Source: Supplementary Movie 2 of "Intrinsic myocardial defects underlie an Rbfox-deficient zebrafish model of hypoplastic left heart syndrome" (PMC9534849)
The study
RBFOX2 encodes an RNA-binding protein that regulates splicing, and damaging variants in it have been found in patients with hypoplastic left heart syndrome. The authors used CRISPR-Cas9 to mutate the two zebrafish orthologs, rbfox1l and rbfox2, and examine the heart's structure and function in double mutants.

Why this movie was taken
It is the double-mutant half of a pair; Supplementary Movie 1 is a control embryo at the same stage. A live rbfox1l;rbfox2 double mutant embryo carrying Tg(myl7:GFP) is filmed at 72 hours post-fertilization, anaesthetised in Tricaine and held in low-melt agarose. The bright signal, shown in greyscale, is GFP in heart muscle cells (cardiomyocytes); the rest of the embryo is seen in brightfield. Single panel, compound microscope. The methods give 15 s recordings for such films, but the file has no clock or scale bar, its playback speed relative to real time is not stated, and many of its frames are repeats.

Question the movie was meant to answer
How do the ventricle and atrium look and move over successive cardiac cycles in an embryo lacking both Rbfox proteins?

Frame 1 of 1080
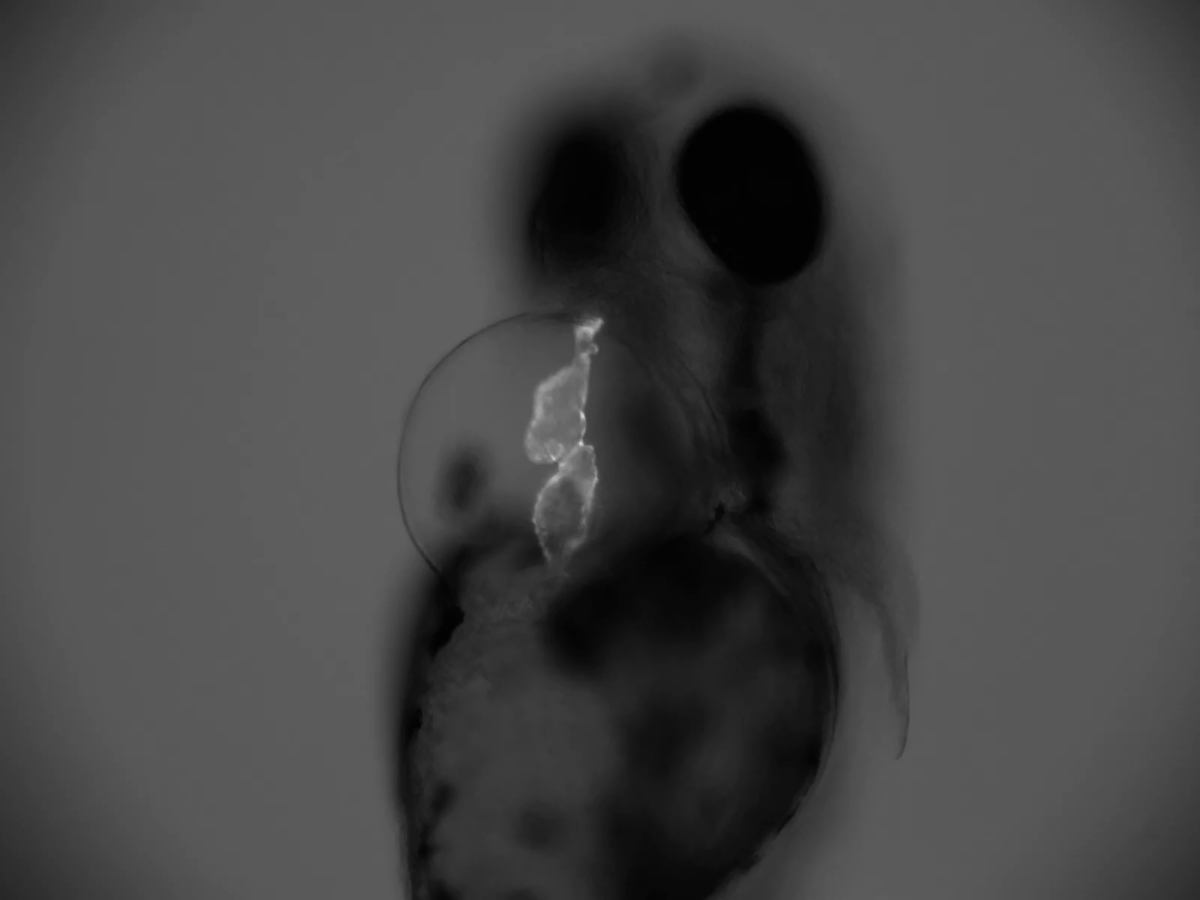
The zebrafish heart at this stage is two chambers in series. The thin-walled atrium collects venous blood over the yolk and contracts first, pushing it through the atrioventricular canal into the ventricle, which ejects it through the outflow tract toward the head. In normal embryos at 72 hpf, looping has brought the chambers nearly side by side, and the pericardial space around them is slim. Rbfox proteins control alternative splicing in muscle, so losing both could alter the proteins cardiomyocytes need for contraction and shape; the movie tests how the chambers perform without them.

This mutant heart is already abnormal. Its myl7:GFP-positive cardiomyocytes form two small chambers strung almost end to end, probably ventricle headward and atrium against the yolk, joined by a tight waist at the presumed atrioventricular canal, with a narrow outflow end at the pericardium's anterior edge. Both chambers have therefore formed, but looping looks incomplete. The pericardium is hugely swollen with fluid, consistent with poor pumping and venous congestion, though a permeability or fluid-balance defect could contribute. That swelling may itself stretch the heart straight. One frame cannot show whether either chamber is contracting, or its phase.

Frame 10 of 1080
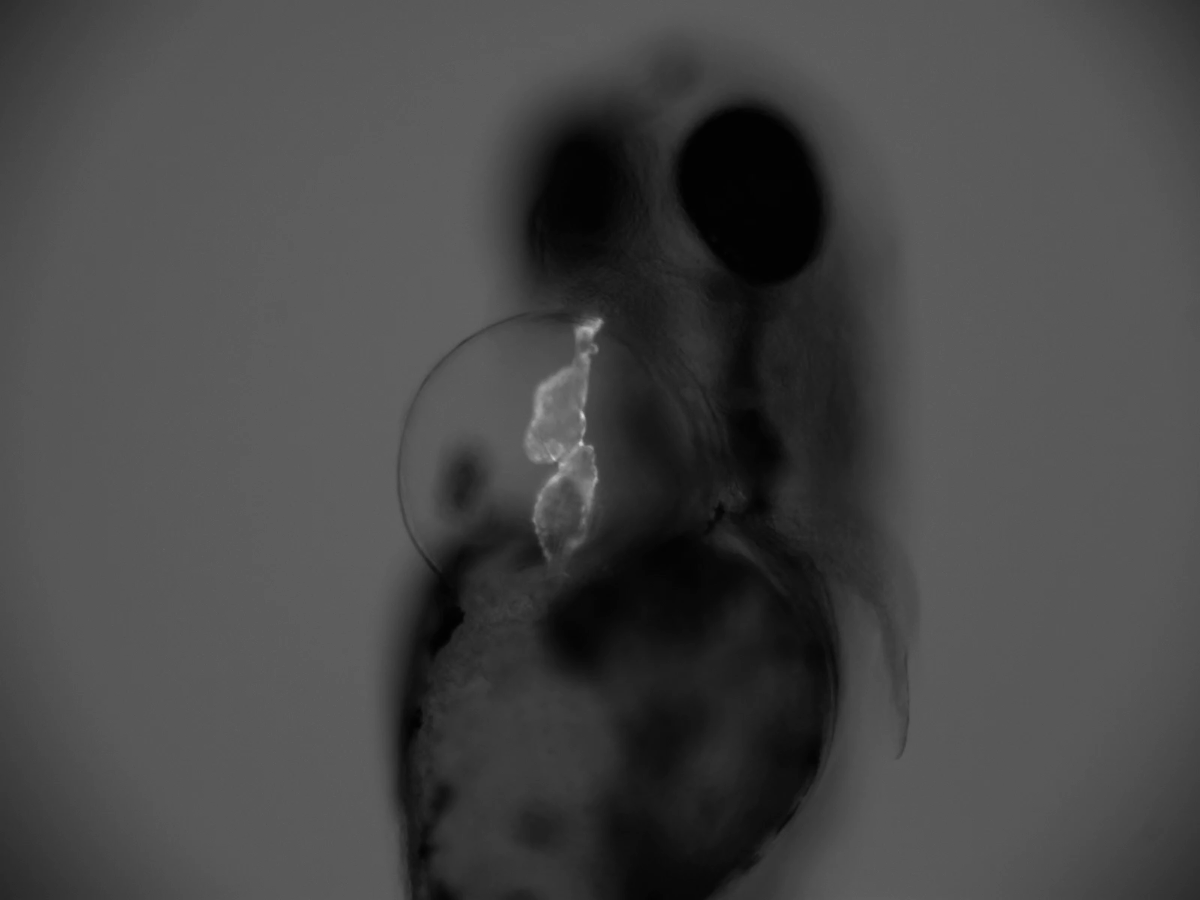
The state of the mutant heart is unchanged from the first frame, but this says nothing about whether it beats, because the file is still holding the same picture and no new moment of the cardiac cycle has been shown. The myl7:GFP-positive walls of the presumed ventricle and atrium, the tight waist and the swollen pericardium therefore match by necessity, not because the muscle is resting.

The time involved would be short in any case. If the file spans the full 15 s recording, these frames last little more than a tenth of a second, whereas a normal heart at this age beats roughly two to three times per second. A regular rhythm, a slow one, contractions too weak to move the wall and complete arrest all remain possible, and a new picture is needed before any of them gains support.

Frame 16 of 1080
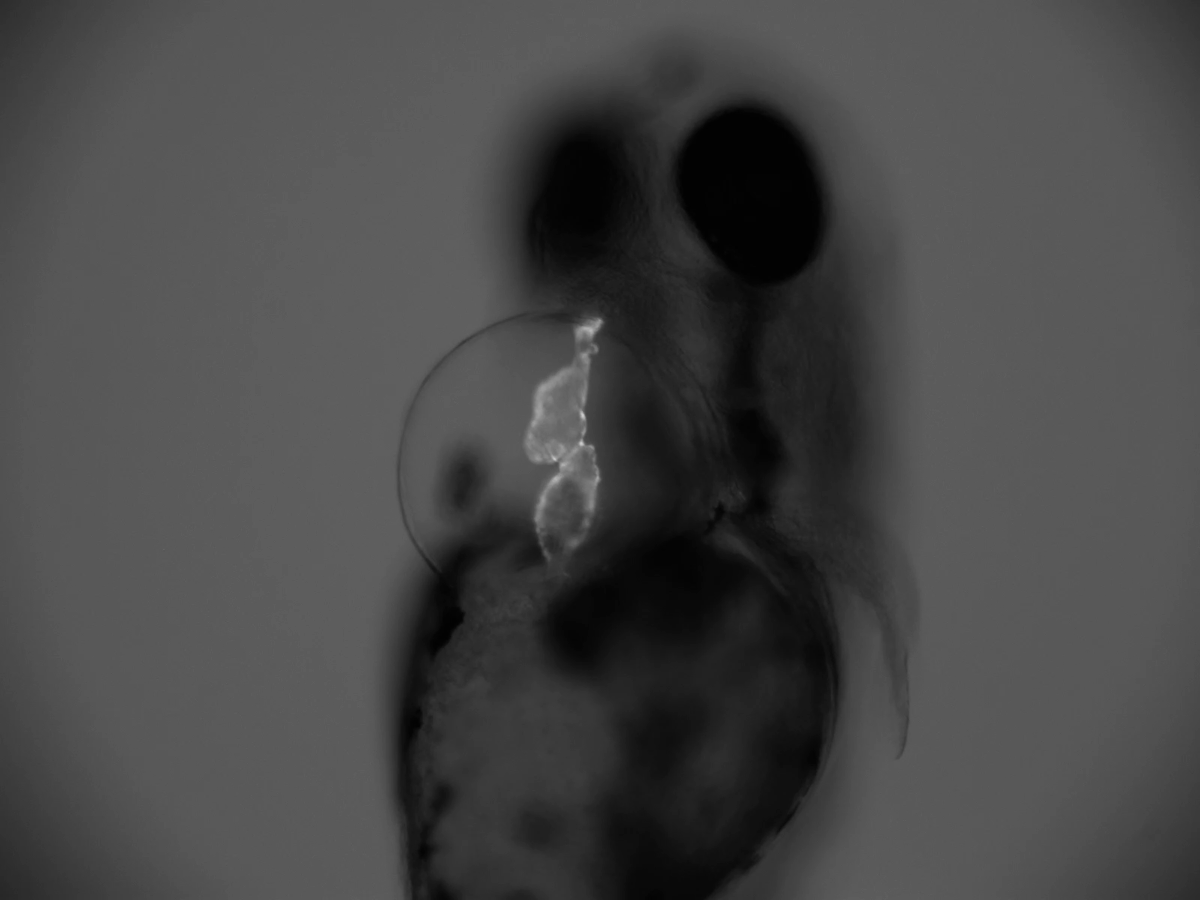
The atrium moves in the first new picture of this mutant heart, which argues against a completely arrested heart. Both myl7:GFP-positive walls of the yolk-side chamber shift away from the side of the pericardium that bulges outward, by about 4% of the chamber's width, and the outline becomes a little smoother and more oval around the darker lumen. The waist and the part of the ventricle next to it are drawn the same way by a much smaller amount, while the rest of the presumed ventricle and the outflow end stay where they were.

Because the two atrial walls shift together, the chamber's width hardly changes, so this view cannot say whether the atrium is relaxing and filling or beginning to contract; passive displacement by returning blood is also possible. The smaller movement beside the waist looks like the atrium tugging on its neighbour. Because the atrium normally contracts before the ventricle, atrial movement beside a nearly still ventricle could be part of an ordinary sequence. It could also mean that the ventricle contracts poorly or receives little blood through the narrow waist. Whether the ventricle follows will help separate these possibilities.

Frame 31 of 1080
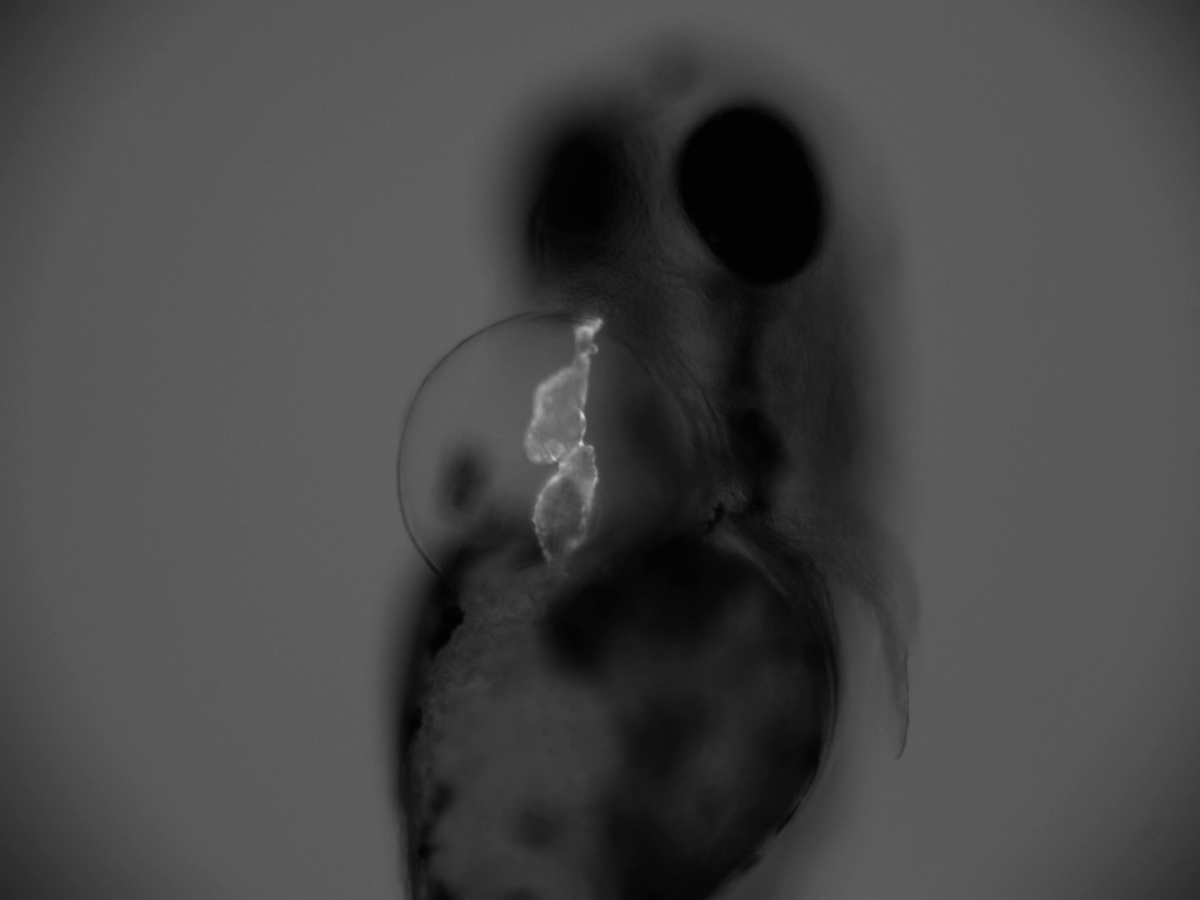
The atrium drifts slightly back toward the bulging side of the pericardium, reversing the small displacement seen earlier, while the presumed ventricle still shows no clear shortening or filling. The opposite myl7:GFP-positive atrial walls move together and the chamber keeps nearly the same width, with its outline again a little more angular. It therefore seems to swing more than squeeze, and little blood is probably displaced.

A back-and-forth shift fits the end of a weak atrial beat, with the wall recoiling as its cardiomyocytes relax. Passive rocking, from venous flow or from contraction out of the focal plane, could look the same. The movement is small but real: the upper ventricle and the pericardial wall do not share it, so the embryo as a whole is not shaking. The ventricle has not visibly followed the atrial movement. That weakly favours poor ventricular contraction or failed conduction across the canal, but without a known time scale a delayed ventricular beat remains possible.

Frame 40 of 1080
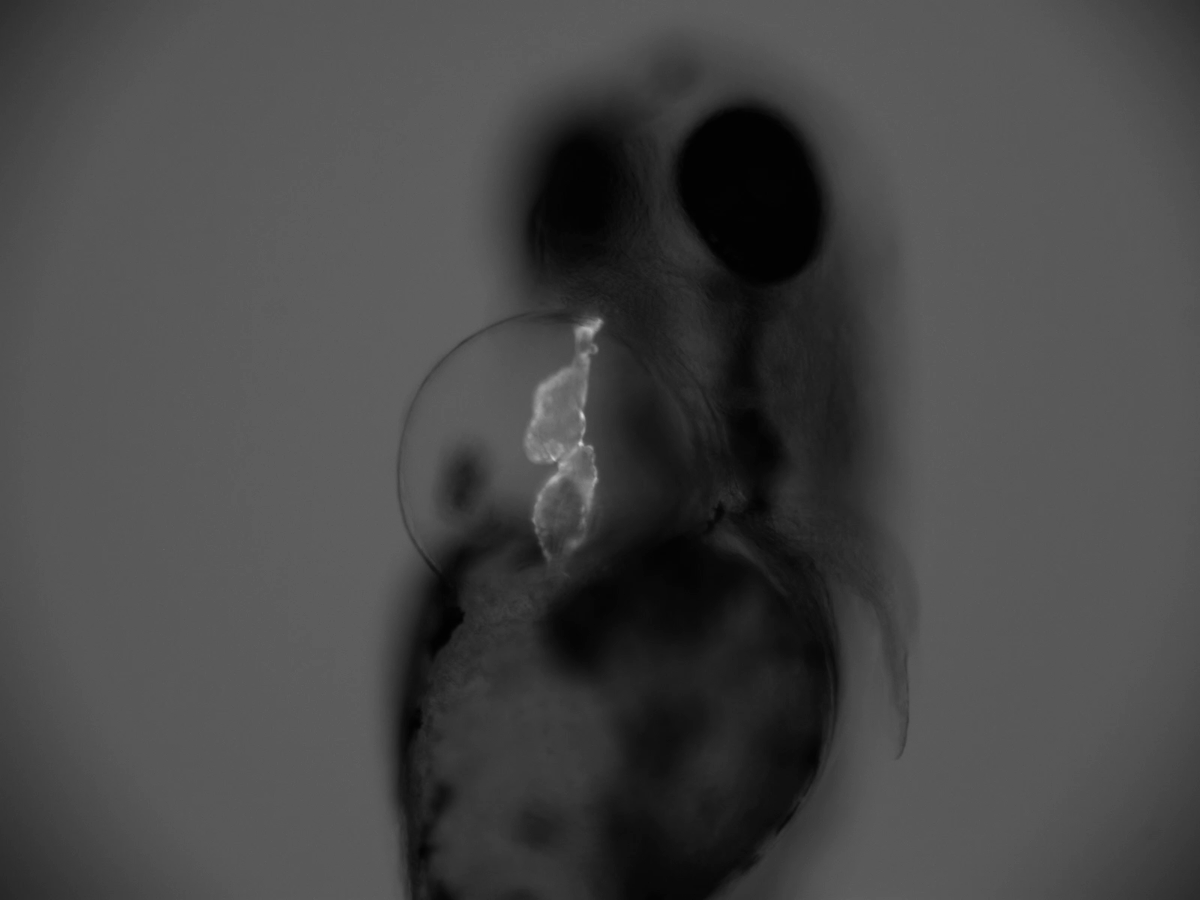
The mutant heart has not been seen at any new moment since the atrium swung back, because the file is still holding that same picture. The unchanged myl7:GFP-positive atrial wall, ventricle, waist and outflow end therefore cannot be read as a pause between beats.

If the file spans the full 15 s, a little over half a second has passed since the first frame, long enough for a normal heart at this age to complete at least one beat. In that time only three different moments have been shown: rest, the atrial swing and the return. None shows a clear ventricular shortening, which makes weak ventricular contraction or failed conduction somewhat more plausible. The evidence is limited, because a brief contraction could fall between so few moments, the time scale is assumed, and Tricaine can itself depress the heartbeat.

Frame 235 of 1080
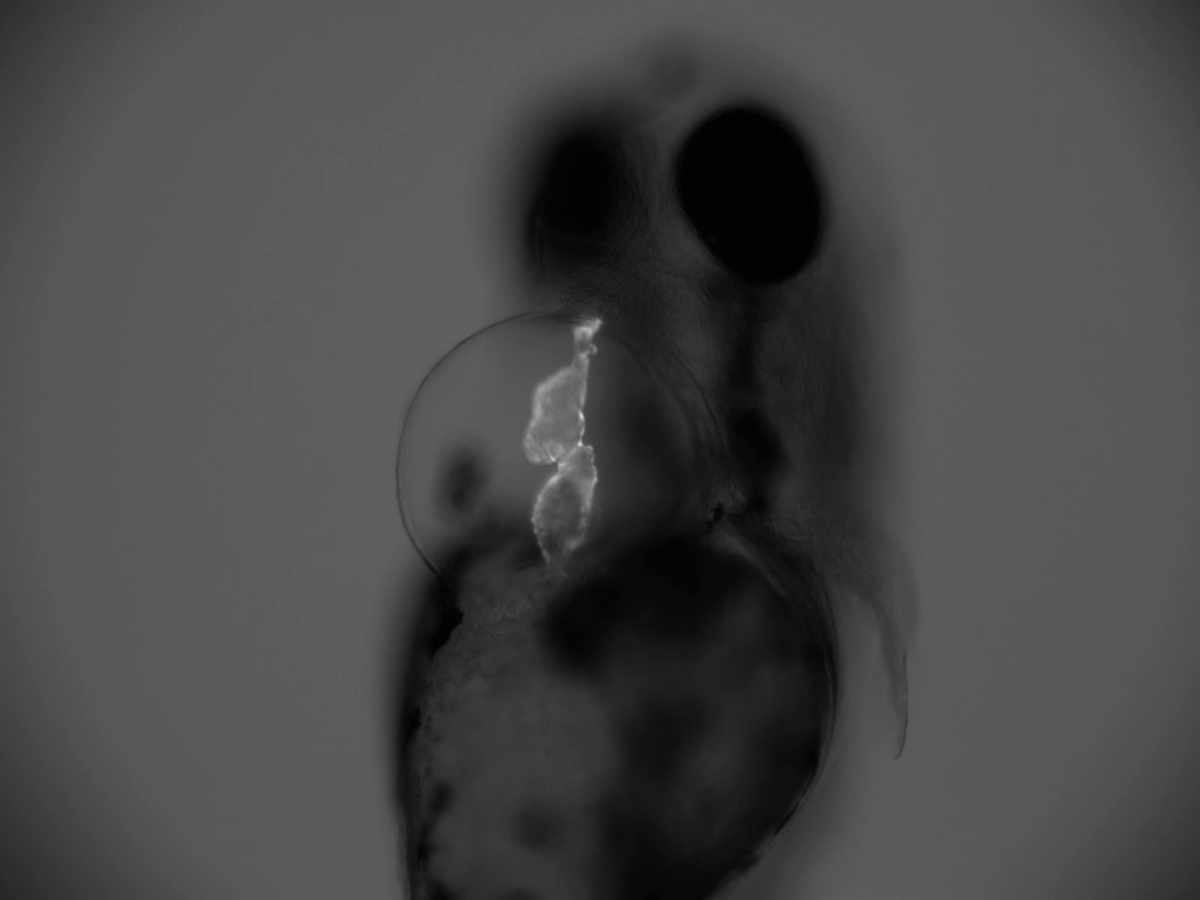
The mutant atrium repeats the same small movement, which makes a rhythmic, weak heartbeat more likely than a single passive drift. Its myl7:GFP-positive wall shifts and becomes slightly rounder, then returns to the same outline about every 43 frames. If the file spans 15 s, that is about 1.7 cycles per second. Only about three different moments are shown per cycle, so the true rate could be faster. The control heart, in a film of the same structure, repeats about every 41 frames, so the mutant rate is probably near normal. The earlier suggestion of a slow rhythm is therefore weakened; pacemaker activity probably persists.

The ventricle keeps nearly the same outline throughout the atrial cycle, with no clear shortening or filling. Over these four to five cycles, both chambers, the tight waist and the swollen pericardium are essentially unchanged. The deficit thus looks more like feeble wall motion than a lost rhythm. Faulty sarcomeres from missplicing could explain it, but failed conduction into the ventricle would look similar, as electrical activity is not visible here.

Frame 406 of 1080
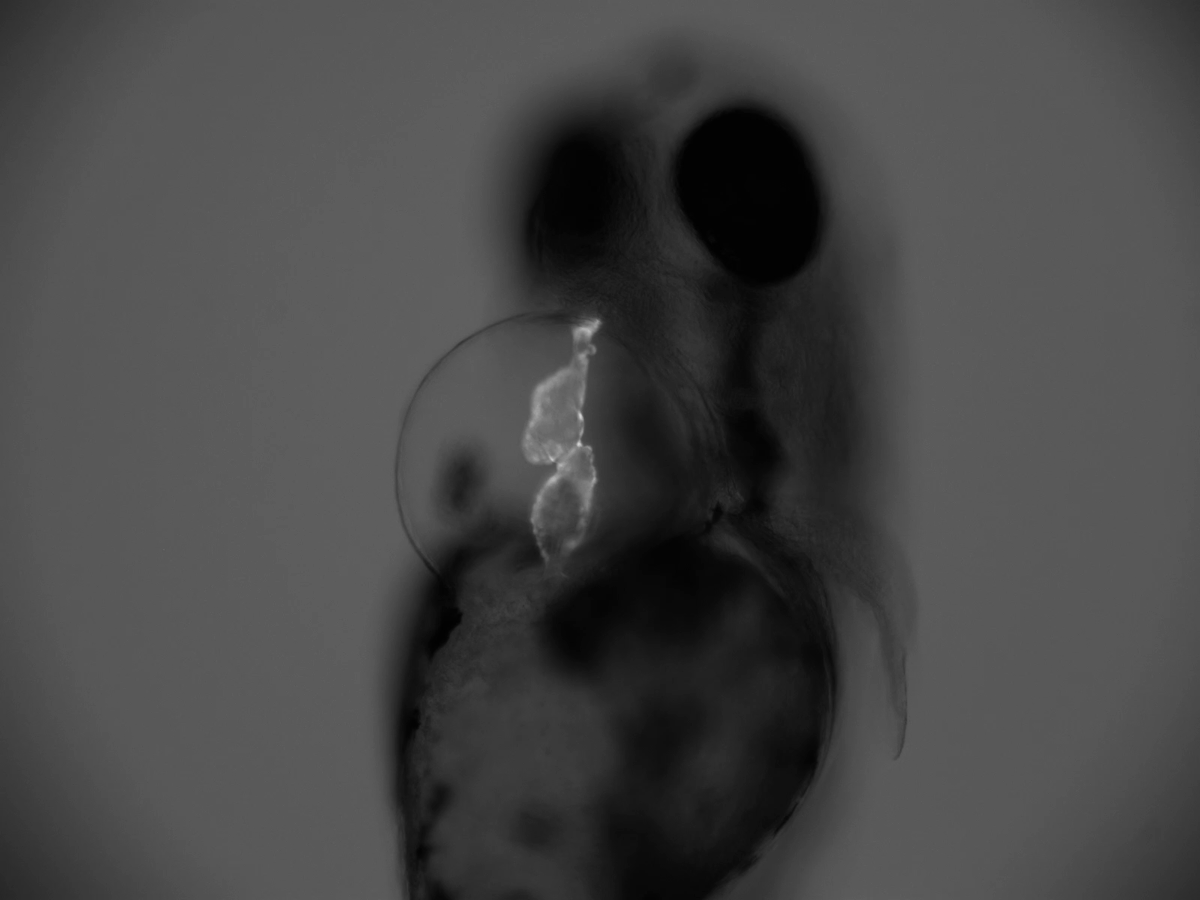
The mutant heart keeps a steady but feeble rhythm. After roughly four more cycles, the myl7:GFP-positive atrium still makes only its slight shift and rounding and then returns, again about every 43 frames. The ventricle keeps its irregular outline with no resolvable shortening, and neither chamber has progressively dilated or collapsed. The narrow waist and swollen pericardium also persist.

This constancy argues against a heart failing during the recording, and gives no sign of deepening depression by Tricaine. A constant anaesthetic effect remains possible, but the control heart, presumably anaesthetised the same way, beats vigorously, so Tricaine alone is an unlikely cause. A pacemaker is probably still triggering the atrium regularly, while the cardiomyocytes turn that signal into very little wall movement. Missplicing of sarcomere or calcium-handling transcripts could cause this, but the movie cannot test it. In other zebrafish mutants, embryos with almost no circulation survive at this age because oxygen diffuses in through the skin, so such a weak heart can persist.

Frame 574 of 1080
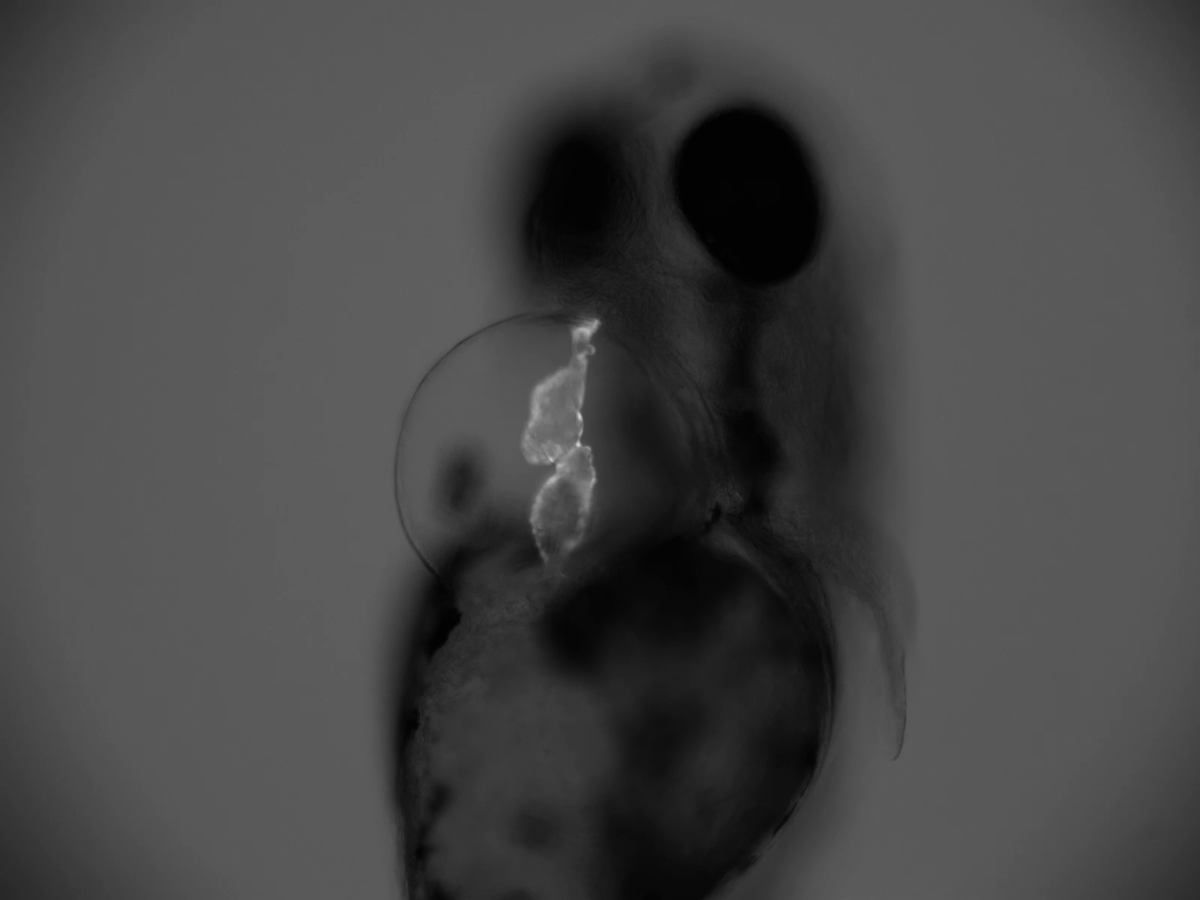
The mutant heart keeps the same weak rhythm through about four more cycles, with no sign of recovery or failure. The myl7:GFP-positive atrium still swings and rounds slightly, then settles back toward its angular outline, its two walls moving together so that its width changes by only a percent or two. The ventricle shows no resolvable shortening. The waist and the pericardial swelling are unchanged, as expected over seconds.

Strong myl7:GFP in both chambers shows that these cells did become cardiomyocytes, so the defect probably lies in later steps such as sarcomere assembly, calcium handling or coupling. GFP is long-lived, however, and does not report whether the contractile machinery is intact. In zebrafish whose atrium cannot contract, reduced flow through the ventricle leaves the cardiomyocytes of its outer curvature with a smaller surface area (PMC13106787). The small, irregular ventricle here could therefore be partly a consequence of weak pumping, as well as a direct effect of losing Rbfox; this movie cannot separate the two.

